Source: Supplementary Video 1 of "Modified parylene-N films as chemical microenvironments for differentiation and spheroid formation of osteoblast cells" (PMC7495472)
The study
The authors culture human osteoblast-like MG-63 cells on surfaces that differ in chemistry and water affinity (parylene N film, UV-treated parylene N film, polystyrene and conventional cell culture plates) and compare how the cells behave on them, without scaffolds or physical treatments.

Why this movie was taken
It is the live recording of MG-63 cells on a plate coated with untreated parylene N; companion movies show the conventional culture plate and polystyrene. The text calls it Supplementary Material 1, taken here to be Video 1. Cells were incubated for 24 h after plating, then imaged for about 18 h on an LS620 live-cell microscope. Single panel, greyscale, with no fluorescent marker described for this recording. The printed clock gives date and time of day, from 2019-04-11 about 22:47 to 2019-04-12 16:27 (about 17.7 h). Frame interval is not stated, some frames are repeats, and no scale bar is shown.

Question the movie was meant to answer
How do the shape, arrangement and surface attachment of MG-63 cells on parylene N film behave over this period?

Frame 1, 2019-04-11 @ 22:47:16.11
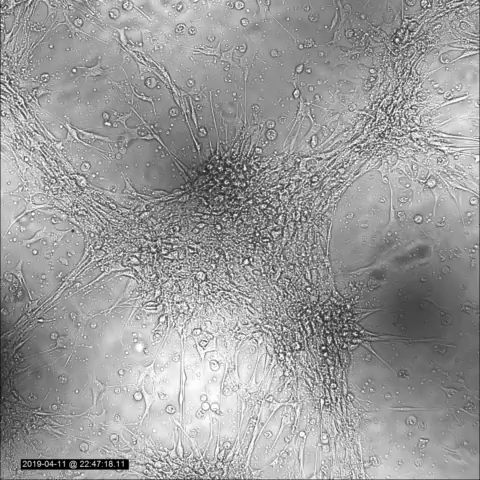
MG-63 cells are osteosarcoma-derived, osteoblast-like cells that normally spread as adherent, fibroblast-like cells. Integrins grip proteins adsorbed from serum, focal adhesions couple that grip to contractile actomyosin, and cadherins join neighbours. The balance between grip on the substrate and pull between cells decides whether they stay as a flat layer or gather into clumps. Untreated parylene N is hydrophobic, which probably alters the adsorbed protein layer and weakens that grip; the recording tests where the balance settles.

About a day after plating, the cells are already far from an even monolayer. They have assembled into a thick central sheet with cords of aligned, elongated cells running to other masses at the field's edges, leaving wide, sparsely occupied film between. Two darker, tightly packed foci within the sheet are probably multilayered, since unlabelled contrast here comes from cell edges and thickness. The sheet's smooth, inward-curving borders and the straight cells radiating from the foci suggest a network under tension, still anchored at its margins. A few spindle-shaped and branched cells remain spread in the gaps, so the film does permit attachment. Scattered round bodies there may be loosely attached, dividing or dying cells; one frame cannot distinguish these.

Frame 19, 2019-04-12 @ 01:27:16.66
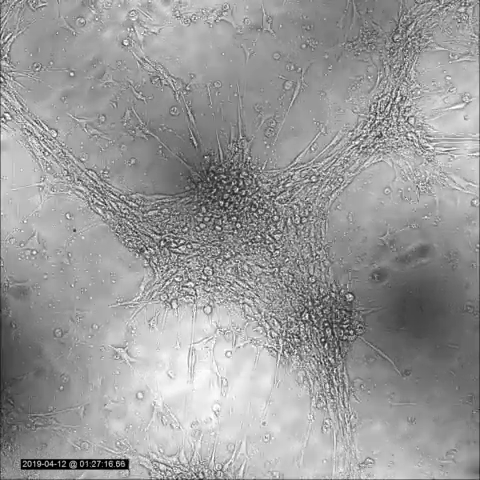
The sheet is contracting: pull between cells is beating grip on the film wherever anchorage is weakest. The thin cord running toward the lower-left mass gives way first: it thins but still spans at about 23:47, has parted by 00:07, and its stub is drawn into the sheet by 00:47. The strand joining the upper focus to a cord of cells above it also parts by 00:47, its remnants shortening to either side. Most strands bridging to the mass below are then lost, and the sheet's left and lower borders draw inward, leaving nearly bare film. The surviving left cord becomes narrower and straighter, as expected if cells are pulled into line along the remaining load path.

Probably actomyosin tension, passed between cells through cadherin junctions, peels weak focal adhesions at the margin; each lost anchor would shift load onto its neighbours. Migration may contribute, but the coordinated retreat of whole borders favours contraction. Attachment still holds locally: branched cells remain stranded on the cleared film, and thin, straight processes still tether the edge. The upper focus shows more rounded, packed cells, consistent with thickening, while the broad cords still hold the network open.

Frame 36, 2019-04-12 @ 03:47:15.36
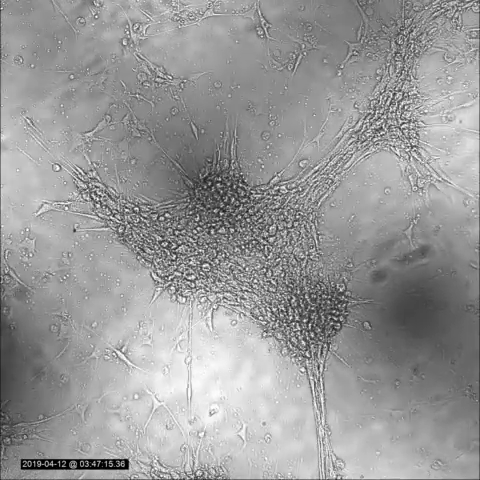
The left cord, one of the sheet's main anchors, has now failed, and its cells are being drawn into the central mass. It thins while still reaching the field edge at about 02:47, then loses its outer attachment by about 03:27. Its blunt end follows inward, trailing a few thin processes. Cells that lay stretched along the cord now look shorter and rounder, as expected when tension is released and cells can no longer hold a spread shape.

The lower cord narrows more gradually, from a broad band to a few taut strands, while the lower focus becomes denser and sharper-edged. Its cells are probably being reeled in by actomyosin pull, though migration along the strands could contribute. Crowding without visible mass death points to compaction rather than cell loss.

The film still offers local grip: flared processes hold the retreating left margin, a single thin tether spans toward the lower mass, and the right cord stays broad and continuous.

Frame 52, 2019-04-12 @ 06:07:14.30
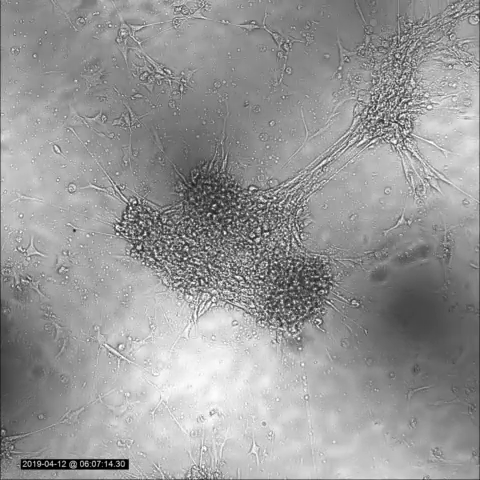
The lower cord, the sheet's second large anchor, has now failed, leaving the right cord as its only broad connection. Its strands merge into a narrow bundle that still spans to the field edge at about 05:07. By 05:27 only a single tapering strand and a fine thread remain, and by 05:47 the strand is gone. Slow thinning followed by sudden loss fits load concentrating on fewer strands until the last attachments or junctions give way. A faint beaded line hangs from the focus along the old path, probably a drawn-out retraction thread; whether it still carries load or is membrane stuck to the film cannot yet be told.

Freed from that pull, the lower focus rounds up and shifts toward the sheet, as expected if actomyosin tension is no longer opposed. The thin tether is lost earlier, by about 04:47, and the left end draws into a compact lobe after its flared anchor releases between 05:07 and 05:27. The right cord narrows to taut strands, so it probably now carries more of the load. Branched cells still grip the film beside the lower margin, so attachment is weak rather than absent.

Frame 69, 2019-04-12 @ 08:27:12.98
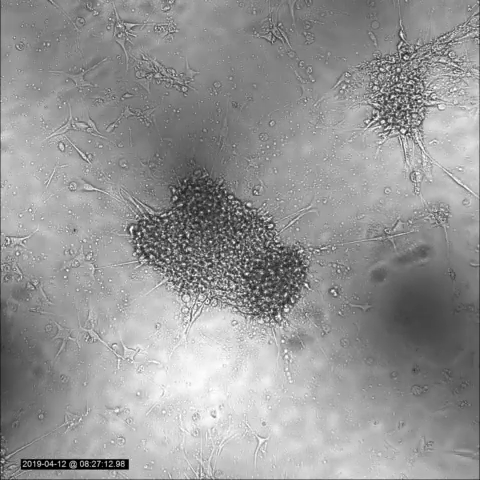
The right cord, the last broad connection, has failed, so the central sheet is now an isolated aggregate. Its strands thin steadily until about 06:47. By about 07:07 they are two beaded threads, one already broken near the sheet end, and by 07:27 both have parted and their stubs shorten toward both masses. Failure along a span loaded at both ends suggests that cell-cell junctions or stretched cells gave way, rather than only anchors on the film.

Without that opposing pull, the aligned cells at the sheet's upper right are drawn in, and the inward-curving border becomes nearly straight and studded with rounded cells. The lower focus moves toward the upper one and the paler region between them darkens, consistent with thickening by actomyosin compaction. The right-hand mass also becomes more compact, though still tethered outward.

New contact is still possible: a long, straight process spans from near the lower focus to cells on the film to its right from about 06:27, although its inner end has separated from the focus by about 07:47. Thin processes and a flared foot at the lower margin still grip the film. The beaded line below shortens and shifts with the aggregate, so it is probably a still-connected thread rather than membrane left on the film.

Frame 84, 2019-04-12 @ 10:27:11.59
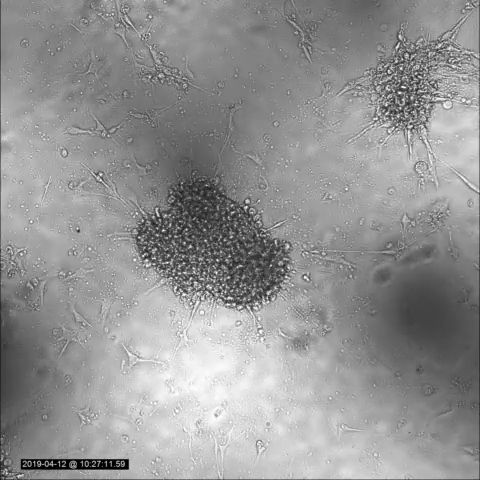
The isolated aggregate is now rounding up and compacting, with no broad cord left to oppose its own contractility. Its footprint falls by about a fifth over the two hours. Nearly all of the change is on one side: the lower-right end draws inward at a steady pace while the left border stays in place, and the once-paler middle darkens until the two foci nearly merge. A fixed left border suggests firmer anchorage there, and the steady pace gives no sign yet that crowding resists actomyosin compaction. Cohesion probably acts like surface tension here, favouring a smaller free border, although the upper lobe still bulges.

Short processes around the margin still grip the film. The lower beaded thread shortens toward the aggregate, and the forked process at the upper right retracts. Above the upper lobe, a cell spread on the film becomes clear, joined to the lobe by a long, thin process that could be either its own trailing part or an extension from the lobe. The right-hand mass follows the same course: its outer sheet splits into taut strands while spikes anchor its margin. Isolated branched cells change shape and remain spread, so cells outside the aggregate still adhere and remodel.

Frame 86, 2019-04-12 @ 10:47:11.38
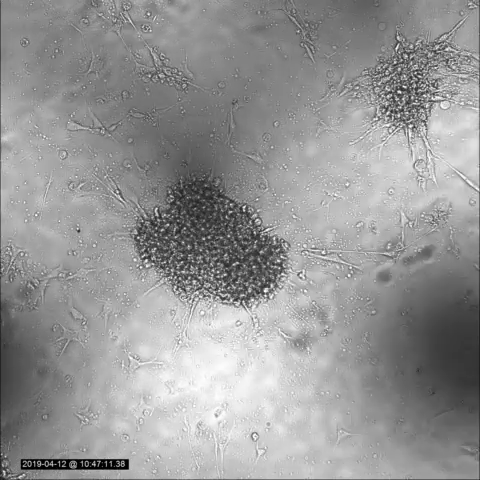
The aggregate goes on compacting at about the pace of the previous two hours: over these 20 minutes its right and lower borders draw in slightly, its footprint falls by only two or three percent, and the notch beside its upper lobe persists. The change is small because the interval is short; nothing here shows that crowded cells have stopped it. The left border still holds its place, as expected if its anchors are the firmer ones.

The long process above the upper lobe has pulled away from the aggregate and shortened into a spindle whose outer end hardly moves. It was therefore probably the trailing part of a cell gripping the film farther out, rather than an extension from the lobe. Release at its inner end would let the cell's own contractility pull the rear forward.

Beside the right end, an elongated cell looks broader and more clearly outlined, though the background brightens here at the same time, so its change in shape is uncertain. Neighbouring long processes remain straight, so single cells still hold tension on the film. The broad dark patch farther right is an out-of-focus shadow, not compaction.

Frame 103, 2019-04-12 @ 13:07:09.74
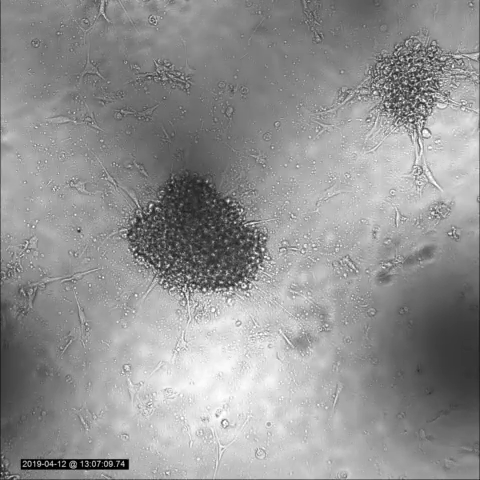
The aggregate is still compacting, losing a further tenth or so of its footprint, but it now also begins to move. Its right and lower borders draw in steadily over the interval while the left margin, fixed until about 11:27, edges outward, so it both shrinks and shifts left. A plausible cause is uneven anchorage: processes persist on the left and upper left, while one of the two prominent lower processes is lost. A cell body beside the upper-left processes also meets and blends into the margin by about 12:07, through crawling, reeling in, or the margin's own advance. The upper lobe narrows and darkens, consistent with thickening by actomyosin pull and cell-cell cohesion.

The long, straight cells beyond the right end lose their span at different times: one collapses into a small cluster by about 11:27, while the other stays stretched past 12:00 and is broken into short pieces by 13:07. Single cells therefore also lose grip. The right-hand mass repeats the earlier sequence: its spikes retract, its upper border rounds up, and its lower processes gather into one bundle still held by splayed feet.

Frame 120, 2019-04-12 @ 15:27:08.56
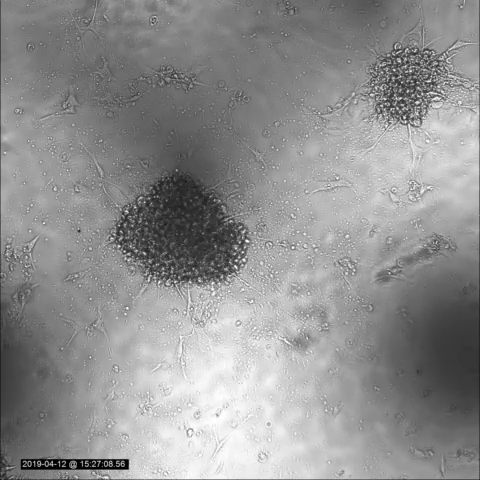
The aggregate now moves more than it shrinks: its left and right borders both travel steadily leftward, carrying its centre about a tenth of its width, while its width falls by only about 5% and its footprint by just under a tenth. Nearby cells do not drift with it, so this is real displacement, probably traction through the remaining left and upper-left processes against weaker grip on the right. The upper lobe merges smoothly into the left flank, as cohesion would favour, but a cleft deepens on the right where a straight process still holds the margin.

The film still supports spreading. The foot of the lower process separates from the aggregate's process by about 14:27, as a spindle-shaped cell whose outer tip keeps advancing, which suggests crawling rather than passive pull. By 15:07-15:27 a thin, curved thread again bridges or nearly bridges the gap, so contact can be renewed. The long cell to the left shortens, so single-cell grip remains transient.

Below the right-hand mass, one foot releases its outer end and contracts between 14:07 and 14:27 while the bundle still spans. The bundle then thins at the mass by about 15:07 and parts from the feet by 15:27, leaving a thin process on the mass and the feet as a separate cluster that is already spreading again. The mass rounds further, yet thin spikes radiate from its top again, probably newly extended or exposed as the border retreats.

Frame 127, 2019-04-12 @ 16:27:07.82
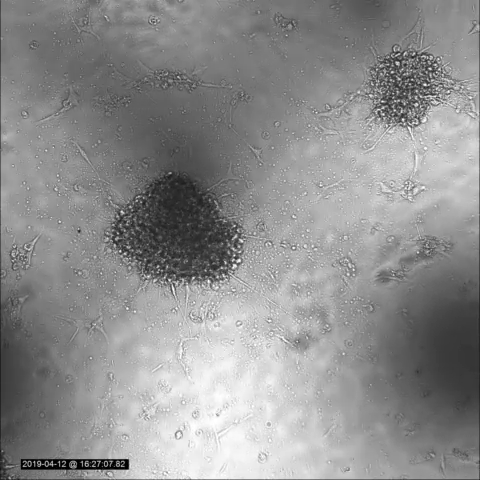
The aggregate keeps shifting left as one cohesive body, its width and footprint almost unchanged, so by the end of the recording it is relocating rather than compacting. At its upper left, a spindle cell's body advances away from the mass while a trailing thread stays linked to it. This makes crawling traction a plausible source of the pull. On the opposite side, the process in the cleft is clear until about 16:07, then thins to a faint remnant, and the cleft softens, as expected if that anchor was helping to hold it open. Straight processes at the right margin and lower right still resist.

The cell below the aggregate loses its clear curved link but remains spread. The right-hand mass loses its upper-right tether, while its lower process again reaches, or nearly reaches, the cluster of former feet by about 15:47. That cluster stays spread and makes a thin link to a neighbouring cell.

Over about 18 h, untreated parylene N permits attachment that individual cells can renew, but probably too weak overall to hold a contractile layer flat. This movie alone cannot assign that to the surface.

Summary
MG-63 cells behave here as a contractile network whose actomyosin pull, probably passed between cells through cadherin junctions, competes with integrin grip on parylene N. At 22:47 the cells form a thick sheet held open by cords of aligned cells. The sheet's margins retreat by 01:27, then its anchors fail in turn: the left cord by about 03:27, the lower by 05:27-05:47 and the right by 07:07-07:27. Each loss probably shifts load to the remaining anchors. Once isolated, the sheet rounds up steadily: its footprint falls by about a fifth between 08:27 and 10:27, as the two dense foci nearly merge, and by about a third by 13:07. It shrinks a little more by 15:27 and not measurably after that, while moving left as a cohesive body. The right-hand mass follows a similar course, rounding up while keeping several tethers. Between the masses, single cells stay spread, change shape and renew their contacts, so grip on the film is limited rather than absent.

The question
The movie answers this partly. It is clear on shape and arrangement: elongated cells in a sheet and cords (22:47) become shorter and rounder as cords fail (03:47), then part of a dense, rounded aggregate (10:27-16:27). Attachment is inferred: retreating margins and lost cords suggest weak or transient hold, while spread cells and persistent processes show that adhesion remains possible. Weak grip and strong contractility could give the same result, and cord breakage partly reflects cell-cell strength. In both companion movies the cells stay a flat, continuous layer of elongated cells with scattered round ones, and no cords or aggregate form, which supports an effect of the film; each is one field, imaged differently, and cell density may differ. A possible route is the protein layer: on related, hydrophobic parylene-C, albumin outcompetes fibronectin and focal adhesions fail to form in another cell type (PMC4342411). Parylene N was not tested there, and this field was already clustered at the start, so how clusters first formed is not shown.

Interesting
1. The cords narrow slowly and then fail quickly, and the right cord parts along its span, near the sheet. Load may concentrate on fewer strands, with junctions or stretched cells the weak point. I am moderately sure. Cutting one cord by laser and measuring recoil and survival of the others, with cadherin and vinculin labelled, would test this.

2. Compaction is one-sided from the start: between 08:27 and about 11:27 the right border retreats while the left stays put. The left border then advances by about a fifth of the aggregate's width by 16:27, toward its left and upper-left processes, while nearby cells do not drift with it. Uneven traction from edge cells could steer the whole mass. I am fairly sure of the movement, less of the cause. Traction-force mapping on a compliant parylene-like surface, or ablating those processes, would test it.

3. Anchors are lost and remade on the same spot. A foot below the right-hand mass contracts by 14:27 while its bundle still spans; the bundle parts by 15:27, yet the feet spread again and a process reaches or nearly reaches them by 15:47. The foot below the central aggregate likewise separates by 14:27 and is bridged, or nearly so, by 15:27. Cells outside the masses may retain or rebuild adhesions, perhaps on matrix they deposit. I am unsure of the mechanism. Fibronectin and paxillin imaging, with and without serum, would test it.

